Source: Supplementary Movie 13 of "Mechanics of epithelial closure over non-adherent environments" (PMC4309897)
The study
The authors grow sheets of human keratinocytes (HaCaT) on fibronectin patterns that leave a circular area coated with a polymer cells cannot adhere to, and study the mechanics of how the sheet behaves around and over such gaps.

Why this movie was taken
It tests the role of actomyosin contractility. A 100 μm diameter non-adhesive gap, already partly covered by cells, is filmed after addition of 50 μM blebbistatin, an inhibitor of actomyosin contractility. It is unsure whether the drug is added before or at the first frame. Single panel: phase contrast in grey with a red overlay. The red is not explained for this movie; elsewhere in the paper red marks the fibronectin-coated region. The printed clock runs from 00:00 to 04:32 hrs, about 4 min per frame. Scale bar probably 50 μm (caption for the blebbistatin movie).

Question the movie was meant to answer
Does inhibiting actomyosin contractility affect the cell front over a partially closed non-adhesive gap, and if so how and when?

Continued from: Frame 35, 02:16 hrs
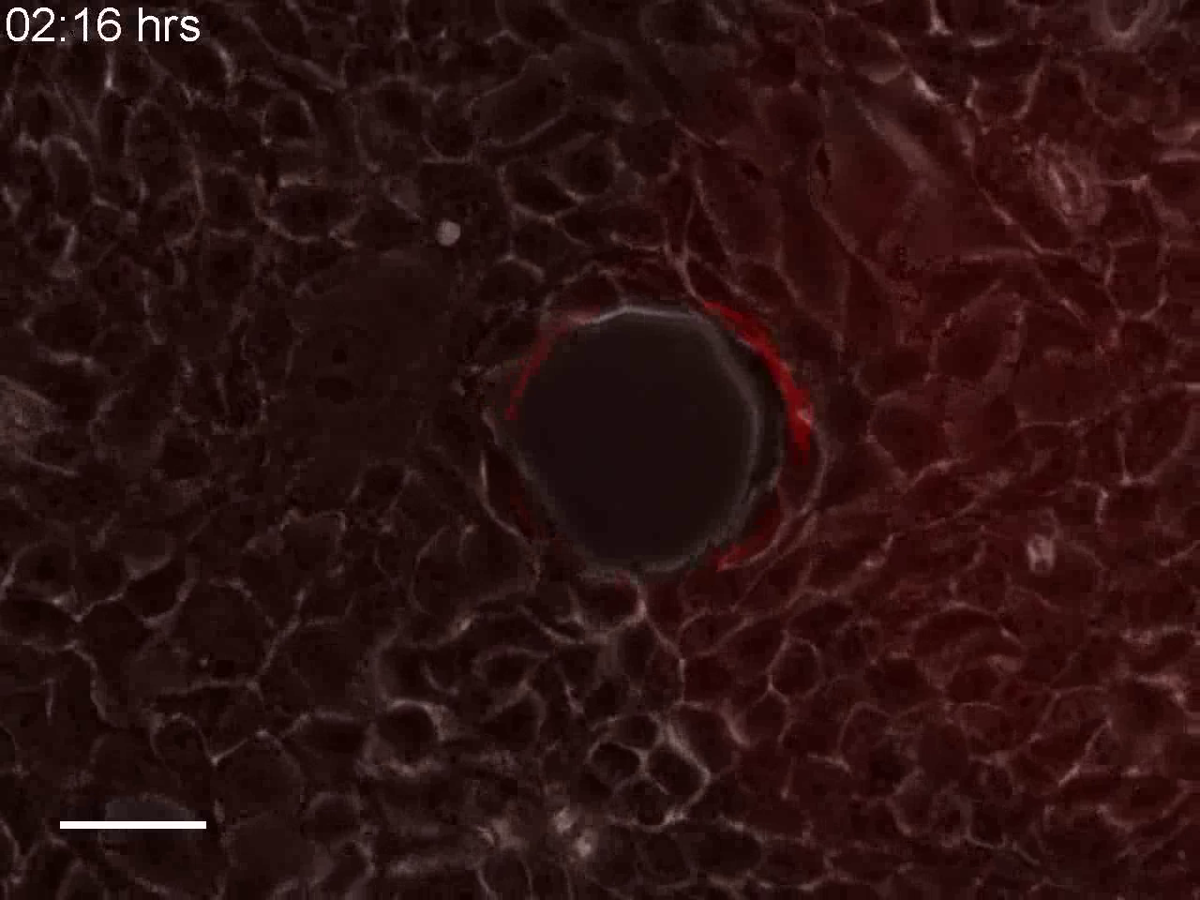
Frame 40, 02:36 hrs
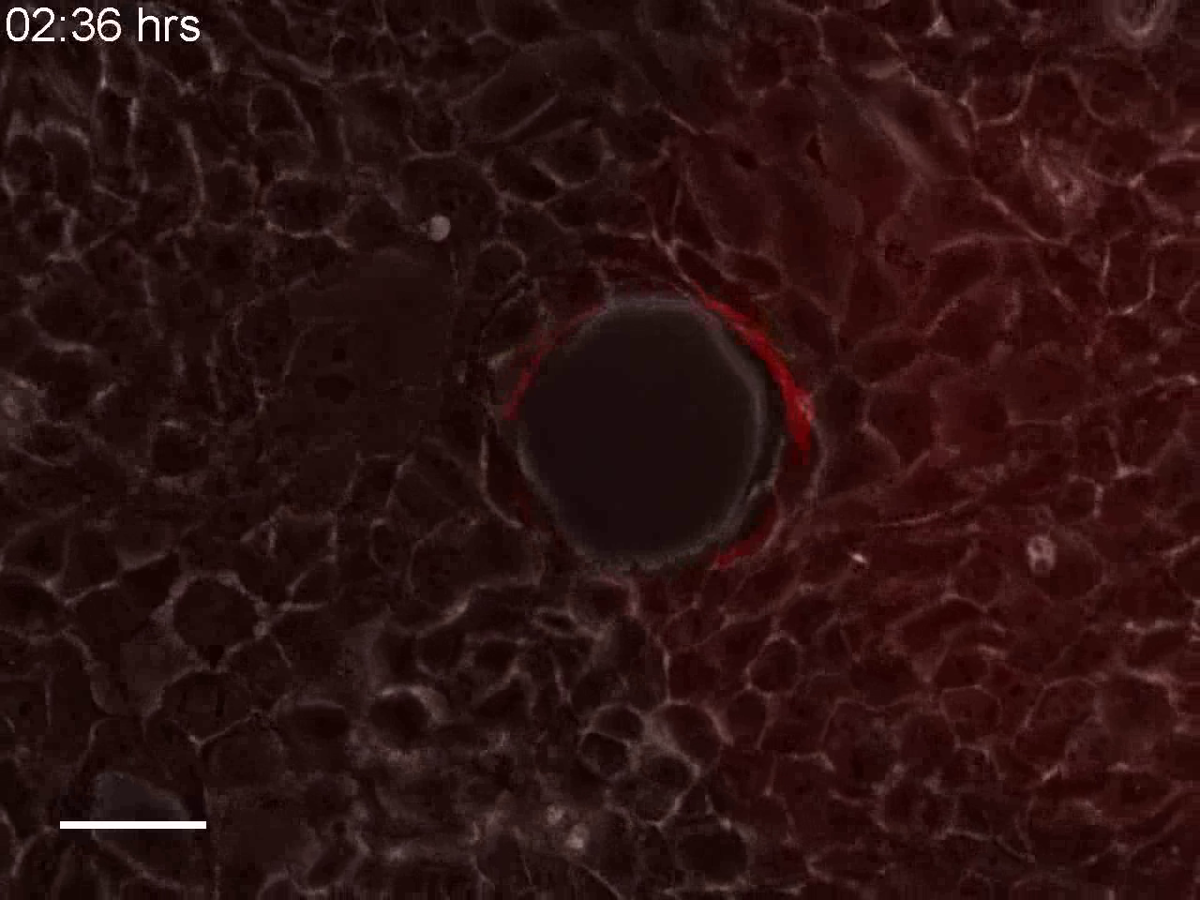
The opening has reached a plateau, but only because gains and losses around the rim cancel. It stays about 88–89 μm across, a little over three quarters of the disc. The formerly thick side still slips back by about 4 μm until it almost meets its fibronectin border, and the flank next to it gives up about 3 μm as its flat stretch becomes rounder. The front facing them creeps inward by 1–2 μm.

These opposite movements follow the sheet. Cells on fibronectin behind the retreating side move away from the gap by about 4 μm, while cells behind the facing side push toward it by about 2 μm. The whole epithelium is thus drifting past the disc, drawing cover off on one side and crowding a little over the border on the other. The inward movement is probably cells being pushed or spreading over the border, and is too small to count as renewed closure.

Keratinocytes on fibronectin still shift and reshape their contacts without opening gaps. Their cohesion and motility thus persist under the drug, but bridging does not resume.

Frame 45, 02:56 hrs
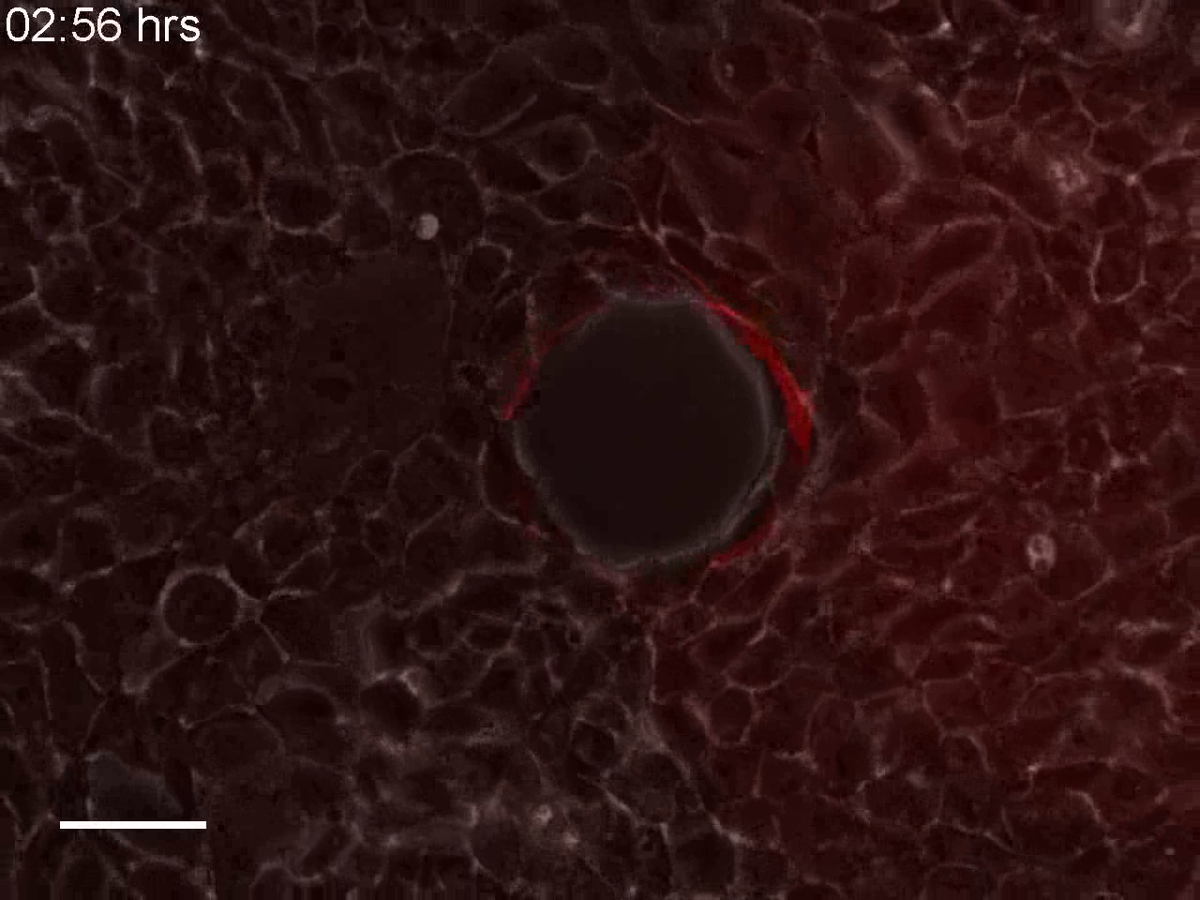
The opening stays on its plateau near 89 μm while its remaining cover is redistributed. On the side with the brightest fibronectin border, which now keeps the widest strip of cover, the edge slips outward by about 3 μm, and the small fold beside it flattens into the edge. The neighbouring stretches give up about 2 μm, while part of the facing rim moves inward by 1–2 μm, so the area hardly changes. The cells anchored behind the bright border scarcely move, so this strip is shortening or taking up slack rather than being carried by the sheet; nothing suggests that closure has resumed.

Keratinocytes on fibronectin keep changing shape. Well away from the gap, one cell completes a gradual rounding from a polygon to an almost circular outline, while some rounded cells nearer the gap lose their bright outlines and seem to flatten. The first could be mitotic rounding or relaxation of its neighbours' pull, but no division is visible, and a focus shift could contribute to the second. The anchored sheet stays continuous throughout.

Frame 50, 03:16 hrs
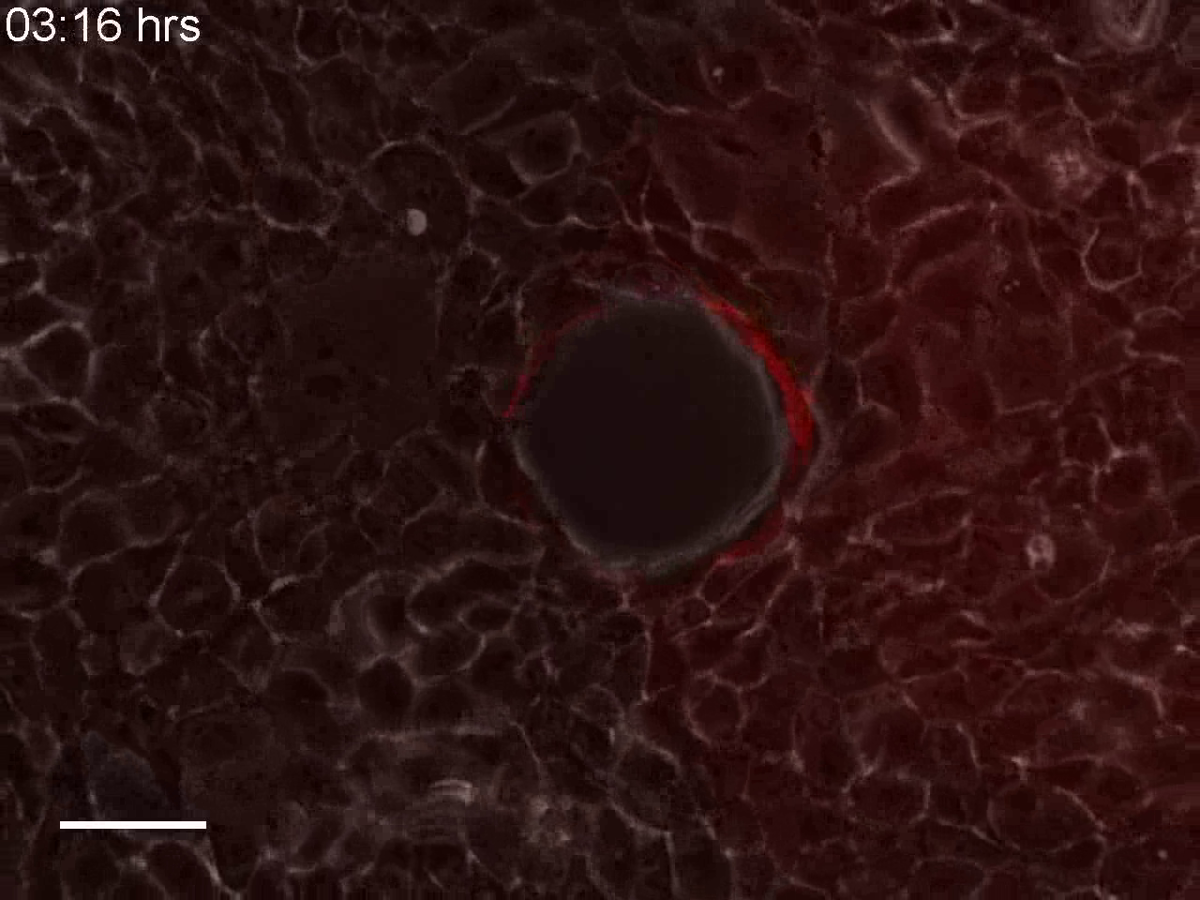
The suspended front is giving way again where most cover remains. On the side with the brightest fibronectin border, the edge slips outward by about 5 μm, the same stretch that yielded before, while the facing side barely changes. The opening leaves its plateau and reaches about 92 μm across, over four fifths of the disc. The cells anchored behind this border hardly move, so the strip is probably shortening as rim-anchored cells draw in its slack, and no part of the front clearly advances.

In the anchored sheet, the cell that had become circular stays round until about 03:04, then loses its outline and is polygonal again by 03:16, still joined to its neighbours. No furrow or daughter pair appears. This could be a brief loss of tension at its contacts. It could also be mitotic rounding followed by failed division, since blebbistatin at 25–50 μM blocks cytokinesis in HeLa cells [PMC4886532], but no chromosomes are resolved to test that.

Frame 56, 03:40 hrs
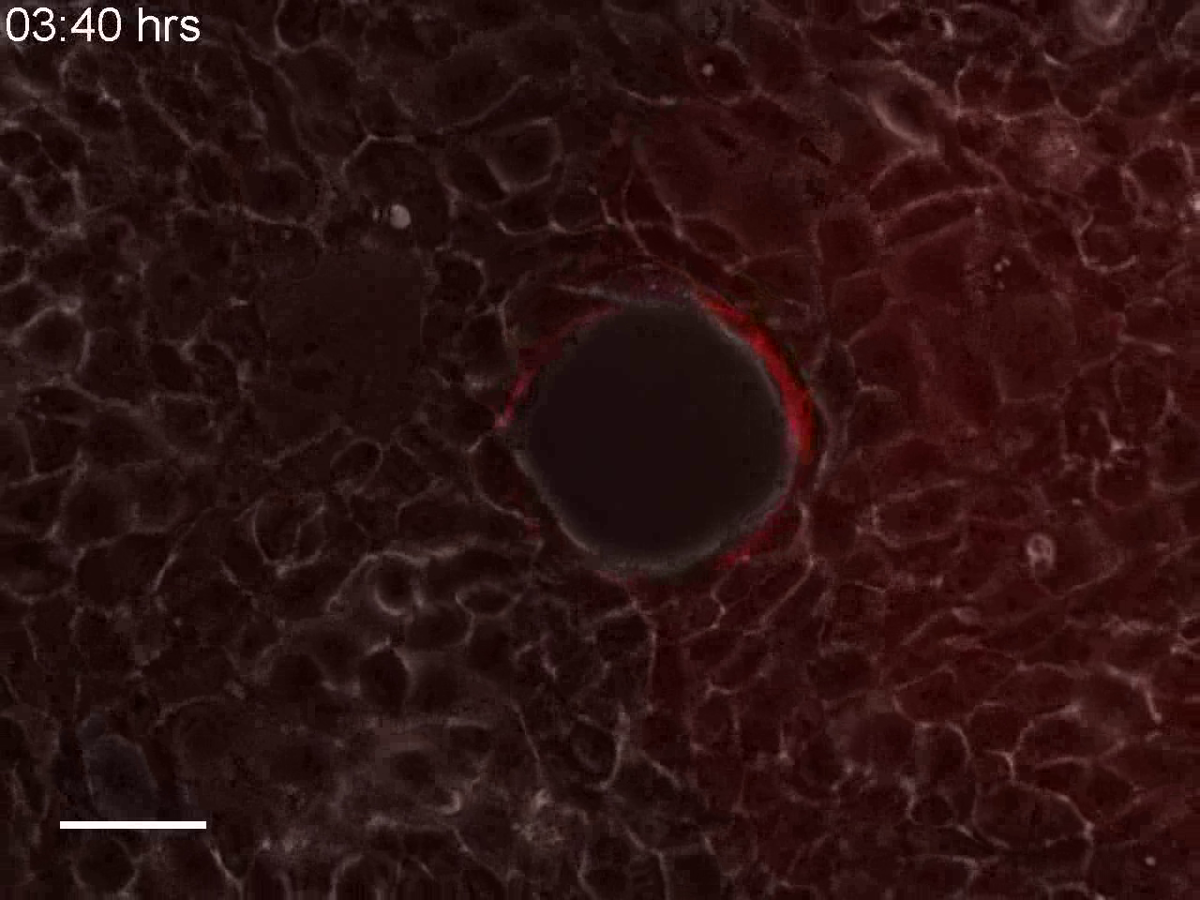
The suspended front has settled back into a plateau: small opposing shifts around the rim leave the opening near 90 μm. On the side with the brightest fibronectin border and the flank next to it, the edge gives up another 2–4 μm, and a remaining fold smooths into the front. The opposite edge moves inward by about 2–3 μm. The cover thus still takes up slack, but without net closure; the small gain could be one cell pressing or spreading over the border.

Behind this inward edge, many anchored keratinocytes drift gradually away from the gap by about 4–6 μm, so the edge is not being carried in by a wholesale flow of the sheet. Some contacts there fade while nearby cells develop clearer, rounder outlines. This probably reflects contact remodelling or changes in cell height, and I see no furrow that would identify division. The sheet stays continuous, so cohesion and motility persist while bridging remains stalled.

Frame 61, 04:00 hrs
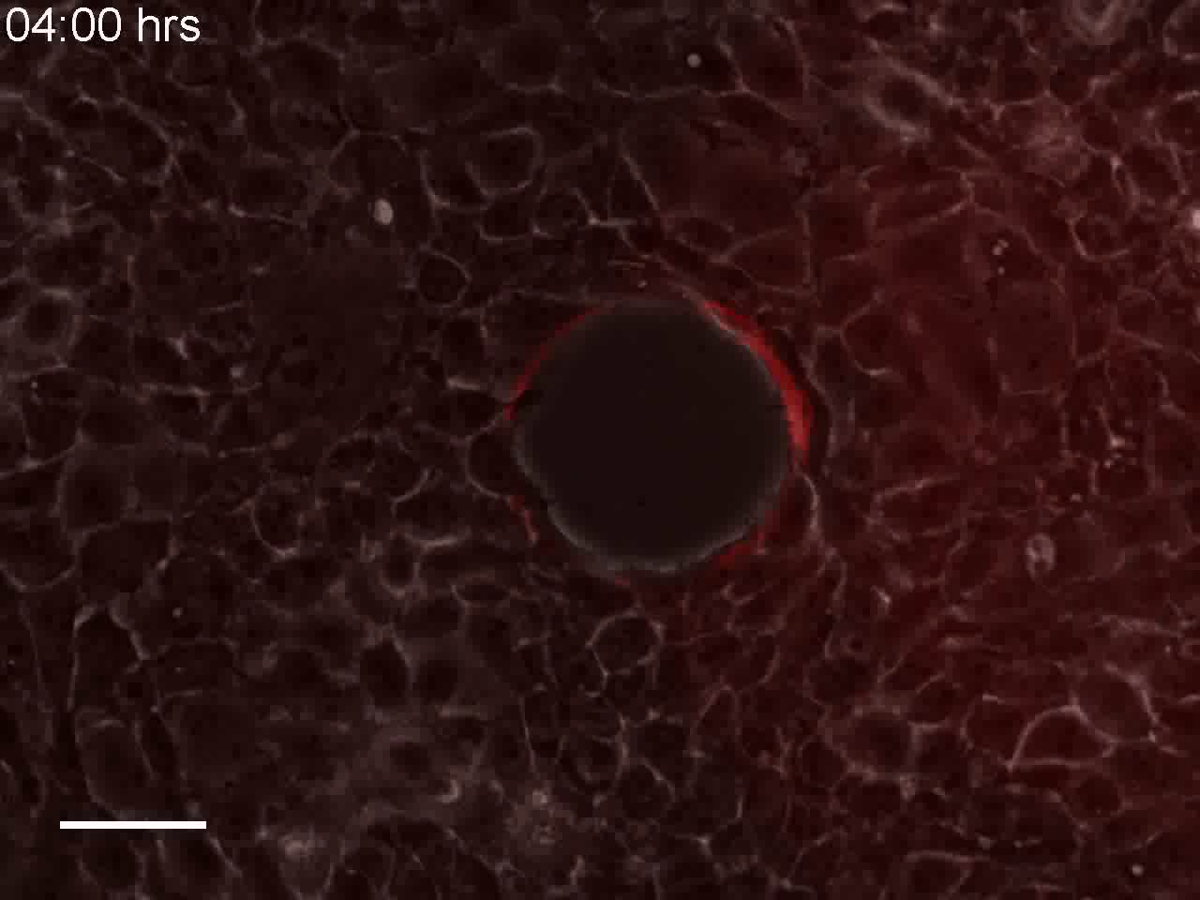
The suspended front is still near its plateau, yielding only slightly. The side with the brightest border gives up another 1–2 μm and now lies almost on the fibronectin, so its broad strip of cover is essentially gone. The opening reaches about 94 μm across. A flank that keeps a narrow fringe seems to withdraw by about 2–3 μm, but this shows mainly in the last frame, when the compressed image is refreshed, so its size and speed are uncertain. The inward gain seen earlier has not grown into bridging, and the remaining fringe is probably being taken up by rim-anchored cells.

Keratinocytes on fibronectin stay joined and mobile. Those beyond this flank drift steadily away from the gap, by about 3 μm near the rim and up to about 6 μm farther out, which could help pull the edge back or simply be crawling. Cells beyond the brightest border reshape their contacts, and one near the rim becomes rounder.

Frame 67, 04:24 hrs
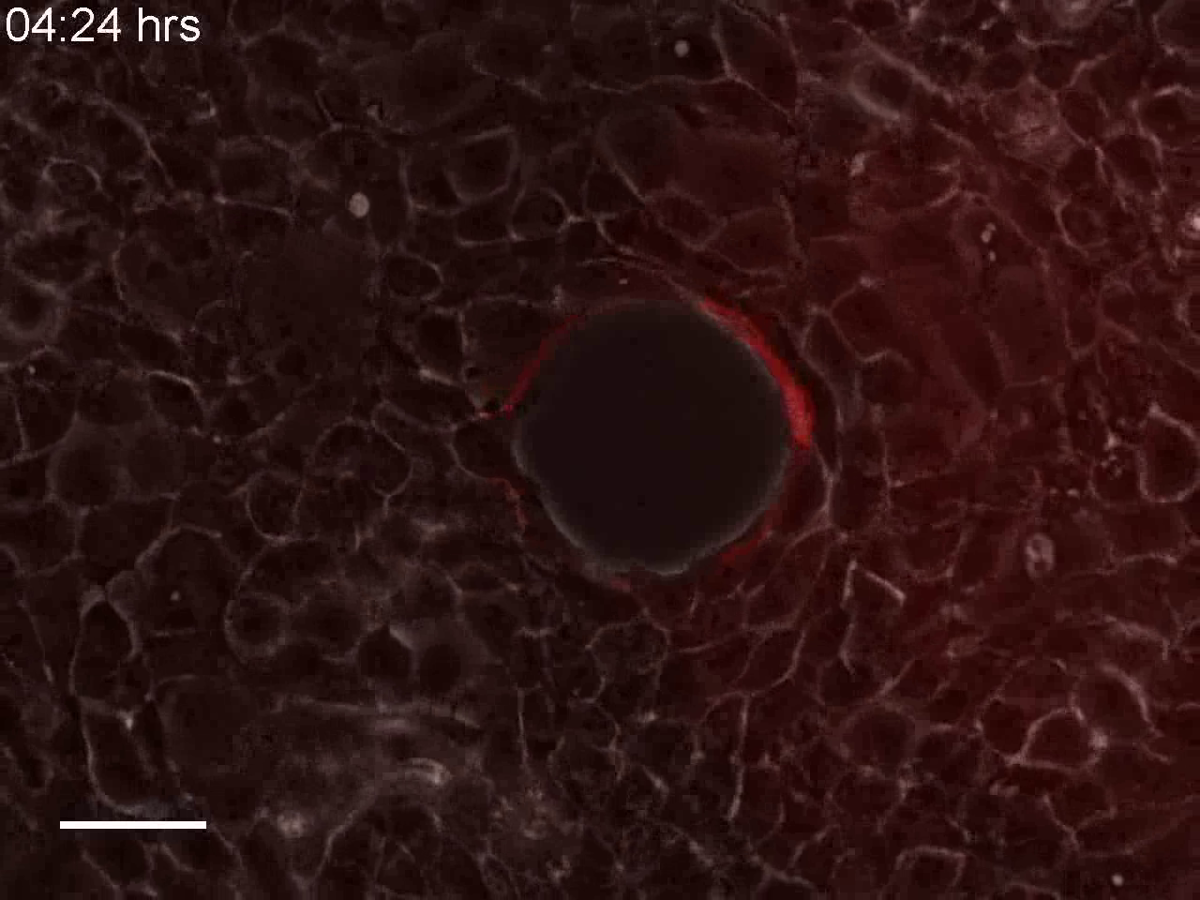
The suspended front holds its plateau while anchored keratinocytes beside it keep crawling away. The opening stays near 94 μm across. Beyond the flank that keeps a narrow fringe, cells drift roughly 4–8 μm away from the gap, steadily rather than in one jump, yet the edge there hardly follows. The fringe and the cells at the rim must therefore be stretching or spreading to stay connected. The fibronectin signal cannot show whether the coating is pulled along, because this layer does not change through the movie and its apparent shifts near moving cells come from compression. A small notch at one stretch of edge does not alter the overall outline.

Farther from the gap, contacts gradually round around a group of cells, and bright, elongated bands develop nearby, probably where cells stretch, overlap or change height. The sheet stays continuous. Cells on fibronectin thus remain motile after most of the cover is lost, supporting the view that such motility alone cannot restore bridging here.

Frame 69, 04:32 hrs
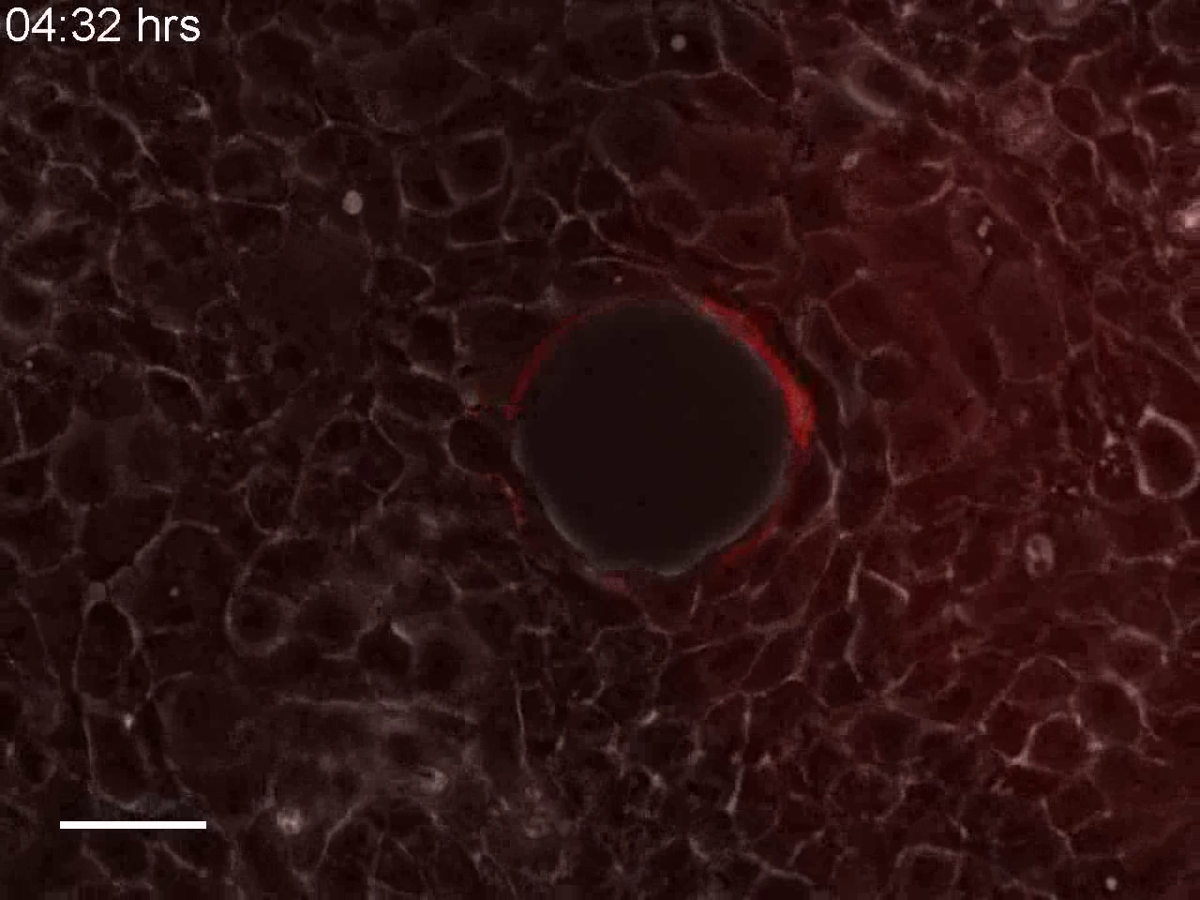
The suspended front ends the movie stalled: the opening stays about 94 μm across, nearly the whole disc, and no stretch advances. The small notch in the edge becomes shallower, and anchored keratinocytes beside the flank with the narrow fringe drift another 2–3 μm away from the gap while the edge stays put, so the cells between are probably still stretching slightly.

Behind the brightest fibronectin border, one cell's angular contact curves into a nearly circular outline, perhaps from lower contact tension or early mitotic rounding. The bright bands farther away dim, so they were probably passing changes in cell height or overlap.

Over the whole movie, the cover is lost mainly in the first hour, then is carried and drawn off piecemeal while the anchored sheet stays joined and keeps drifting across the fibronectin. This fits a suspended front that needs myosin contractility to hold its ground as well as to advance. Untreated gaps in the same study go on to close, which strengthens the link to the drug, though there is no matched solvent control.

